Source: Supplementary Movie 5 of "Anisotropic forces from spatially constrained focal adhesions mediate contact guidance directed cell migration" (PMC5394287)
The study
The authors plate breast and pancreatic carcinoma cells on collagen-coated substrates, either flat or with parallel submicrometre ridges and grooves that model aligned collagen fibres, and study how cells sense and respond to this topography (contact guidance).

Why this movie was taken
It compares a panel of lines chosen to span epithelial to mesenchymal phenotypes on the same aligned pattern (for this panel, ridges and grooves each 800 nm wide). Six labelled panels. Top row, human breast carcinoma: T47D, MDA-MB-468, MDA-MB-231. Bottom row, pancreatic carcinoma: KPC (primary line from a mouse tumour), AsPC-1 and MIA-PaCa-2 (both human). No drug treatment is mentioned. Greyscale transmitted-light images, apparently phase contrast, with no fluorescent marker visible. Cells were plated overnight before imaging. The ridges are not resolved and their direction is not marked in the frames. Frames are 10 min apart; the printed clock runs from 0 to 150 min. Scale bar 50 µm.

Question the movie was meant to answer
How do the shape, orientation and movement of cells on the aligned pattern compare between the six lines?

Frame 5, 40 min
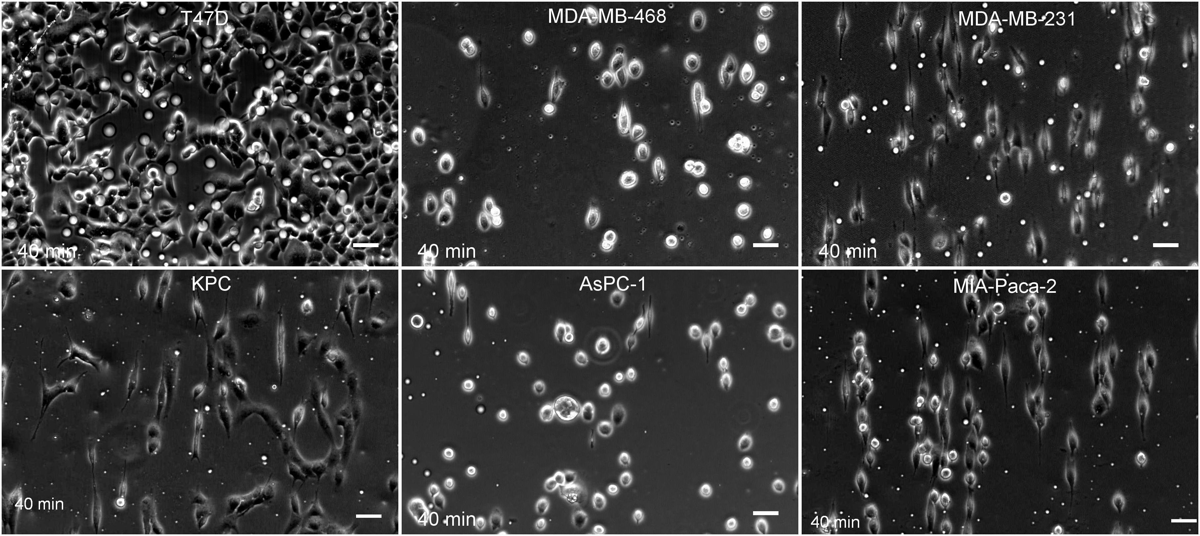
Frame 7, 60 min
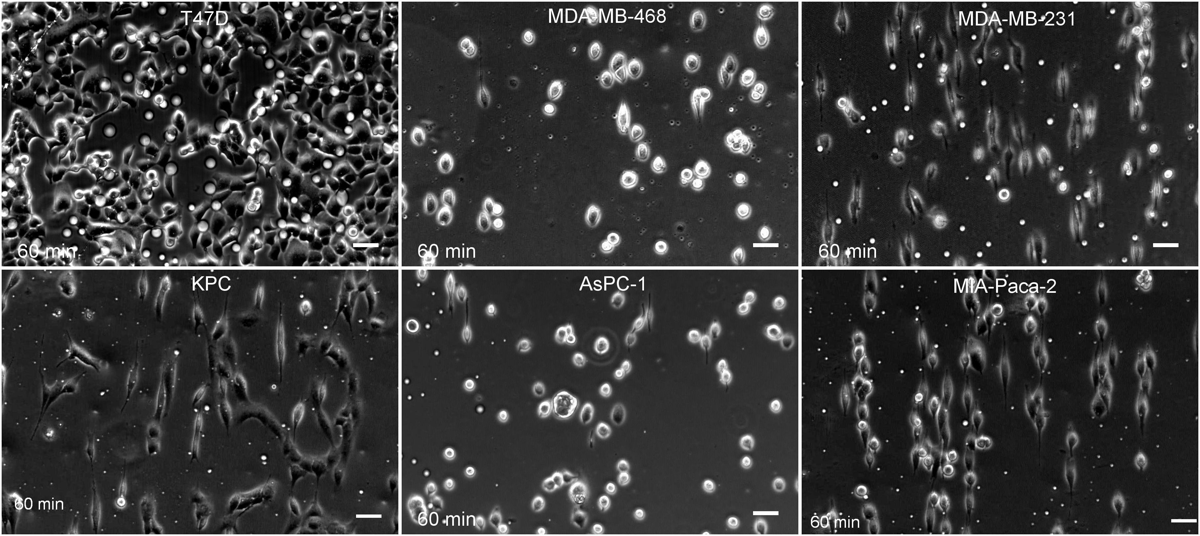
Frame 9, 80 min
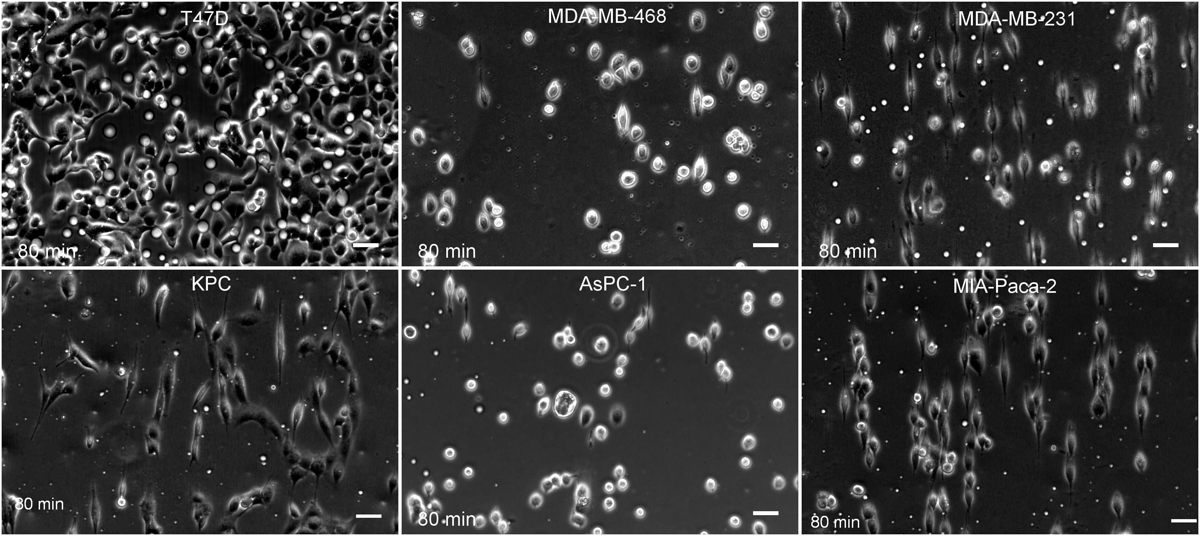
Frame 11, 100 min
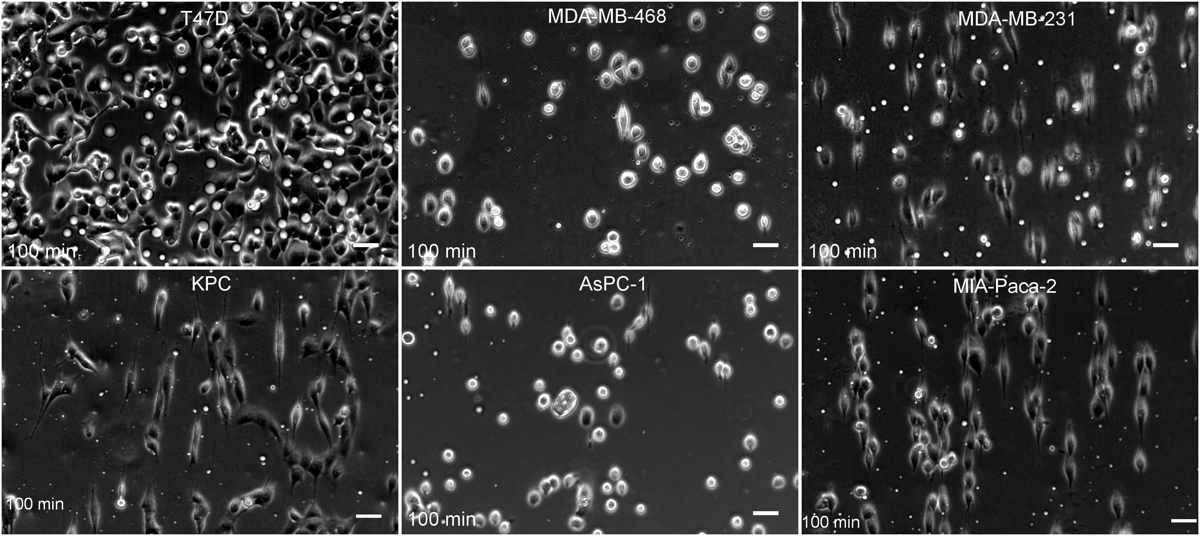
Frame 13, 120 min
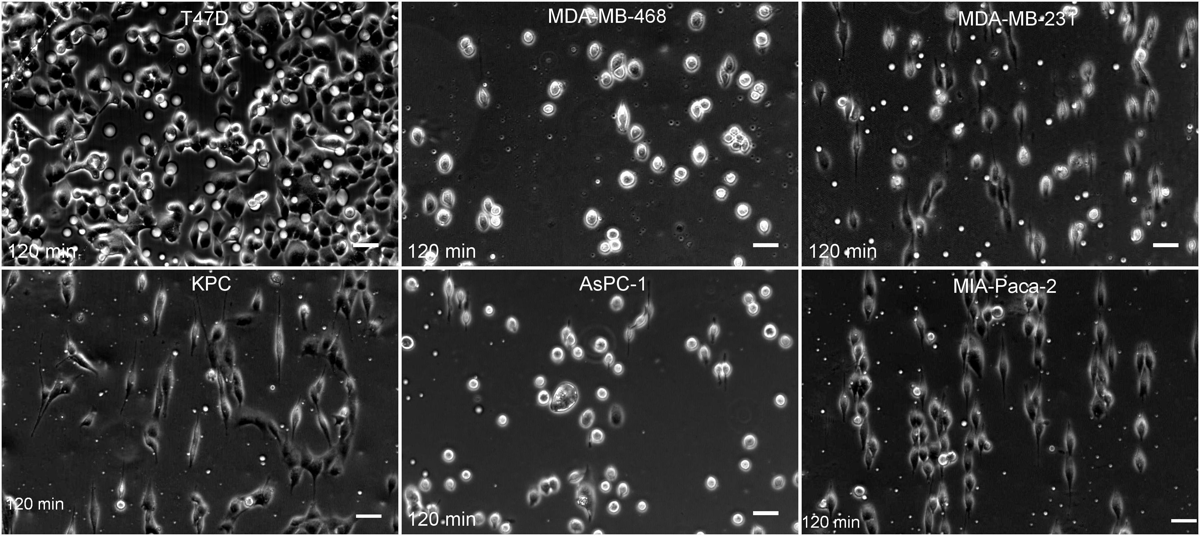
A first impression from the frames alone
A compact, oblique MDA-MB-231 cell travels a long way along the ridges before its body aligns. Seen: a round, granular cell near the lower part of the panel at 30-40 min has apparent successors at nearly the same lateral position, further up the shared axis in almost every frame to about 120 min. The path is very roughly 100 µm. Meanwhile the body is round, then a broad ring-like oval, then clearly oblique, with a long extension back to a cell below that is gone by 130 min. Known: contact guidance is usually explained by aligned adhesions and stress fibres elongating the cell. Inference: the migration axis can be set without an aligned cell body, perhaps by a small front restricted by the ridges or a rear tether. This resembles the compact moving AsPC-1 cell, but occurs in the most mesenchymal-looking breast line. The notes recorded its oblique shape but not its long travel.

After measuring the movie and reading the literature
Rounded cell follows ridges, then passes another cell
One rounded breast cancer cell moved about 130 µm along unseen ridges, its compact shape clear for the first part of the run, and its later slanted outline was two cells squeezing past each other rather than one tilted cell.

What cannot be tested comes first: the movie shows no ridges, adhesions or membrane label, so it cannot say how the cell is steered, and the cell enters from the border, so its earlier shape is unknown.

Seen, in one cell of one: a compact granular MDA-MB-231 cell moves continuously along the shared axis, 128 µm along and 2 µm across from 30 to 120 min. In the first 50 min it covers 89 µm at about 108 µm/h. Its measured aspect ratio is 1.1-1.45 in the four frames that segment; a lower threshold gives 1.98 in one of them, when debris joins the outline. Drift is much too small to explain this. The speed is well above the paper's mean, but the distance is within its plotted tracks.

The oblique body was misread. A second cell comes down from above, rounds briefly, meets the first at 80-100 min and passes on its left. The slanted outline is the two together. A strand joins them at 130 min only, and the lower cell remains. The strand appears after the travel and so did not steer it. This resembles the walk-past known on linear patterns.

Is axial travel while compact general? Long travel is not: none of 14 other compact runs goes as far, and the longest of those is a slender cell scored as round. Axial direction is: when the whole outline, dark tails included, must be compact, 25 of 28 moving MDA-MB-231 steps and 20 of 20 tracks are mainly axial, against 2 of 11 MDA-MB-468 tracks. But compact AsPC-1 are axial too, 13 of 13 tracks, with a wider spread (24 of 37 steps). So the result is not special to MDA-MB-231, and it sits uneasily with the paper's near-zero index for amoeboid AsPC-1, though my compact class is not their amoeboid class. Several compact bodies also carry tails.

Inference: a short rounded phase of the normal mesenchymal cycle, with direction kept by protrusions and adhesions, is most likely (60%). Protrusion-level guidance is already published. Ridge-guided amoeboid movement (20%) and rolling (10%) remain open.

The paper plots long MDA-MB-231 tracks, a mean aspect ratio near 4 on ridges and orientation by line, but sorts direction by roundness only in AsPC-1. What is left as new is small: in one field, compact MDA-MB-231 bodies still move along the axis. It did not repeat as a long compact run in 0 of 3 other movies.

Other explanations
1. Different cells at these positions before contact (about 3%): against, steps of 14-22 µm to frame 10, within a cell length, no competing cell. A/D swap at contact (about 10%): against, A stays right and D left in each frame; would not affect the first 89 µm.
2. Drift or flow (about 2%): against, static beads; A and D move oppositely at the same time.
3. Loosely attached cell rolling (about 10%): for, round, bright and fast; against, axial path and later spreading. Other isolated 231 tracks reach best 30-min speeds of 92-125 µm/h, some possibly mis-linked.
4. Amoeboid mode guided by ridges (about 20%): for, round and fast, and compact AsPC-1 here are also mainly axial (13/13 tracks); against, the paper's amoeboid AsPC-1 have trajectory index near 0. Untested.
5. Rear tether sets direction (about 3%): against, strand seen only at frame 14, after nearly all the travel.
6. Rounding around division (about 5%): no division or sister seen; border entry leaves it open.

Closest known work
Nearest: PMC5394287 (source, opened): same line and pattern, long axial tracks; direction sorted by roundness only in AsPC-1. Left as new: axial movement of compact MDA-MB-231 bodies on the same pattern, in one field.
PMC5662575 (opened at passages): guidance set by individual protrusions and adhesions, persists under myosin II inhibition; fibres and HT-1080; does not follow compact untreated MDA-MB-231.
PMC5161303 (opened at passages): defines walk-past on linear patterns and cites MDA-MB-231 experiments; same event on adhesive stripes.
PMC5997297 (opened at passages): MDA-MB-231 guidance depends on cell cycle; no body-shape split in passages read.
PMC7357833, PMC3773336 (abstracts only): alignment on lines without enforced adhesion alignment; 1D collision outcomes.

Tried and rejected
First segmentation merged the panel and was discarded. Automatic outlines of A fail from frame 8. Single oblique body rejected by tracing D from above. Tether as driver rejected on timing. My own earlier claim that AsPC-1 compact cells lose guidance here was dropped: 13/13 strict tracks are mainly axial. Claim that compact bodies have no tails was dropped. An oblique bright pair with a doubtful link gives the largest sideways steps. MDA-MB-468 comparison is confounded by clusters and few movers. Drift tested. Searches 23-25, 30-33 found no study that sorts ridge migration of MDA-MB-231 by body shape.

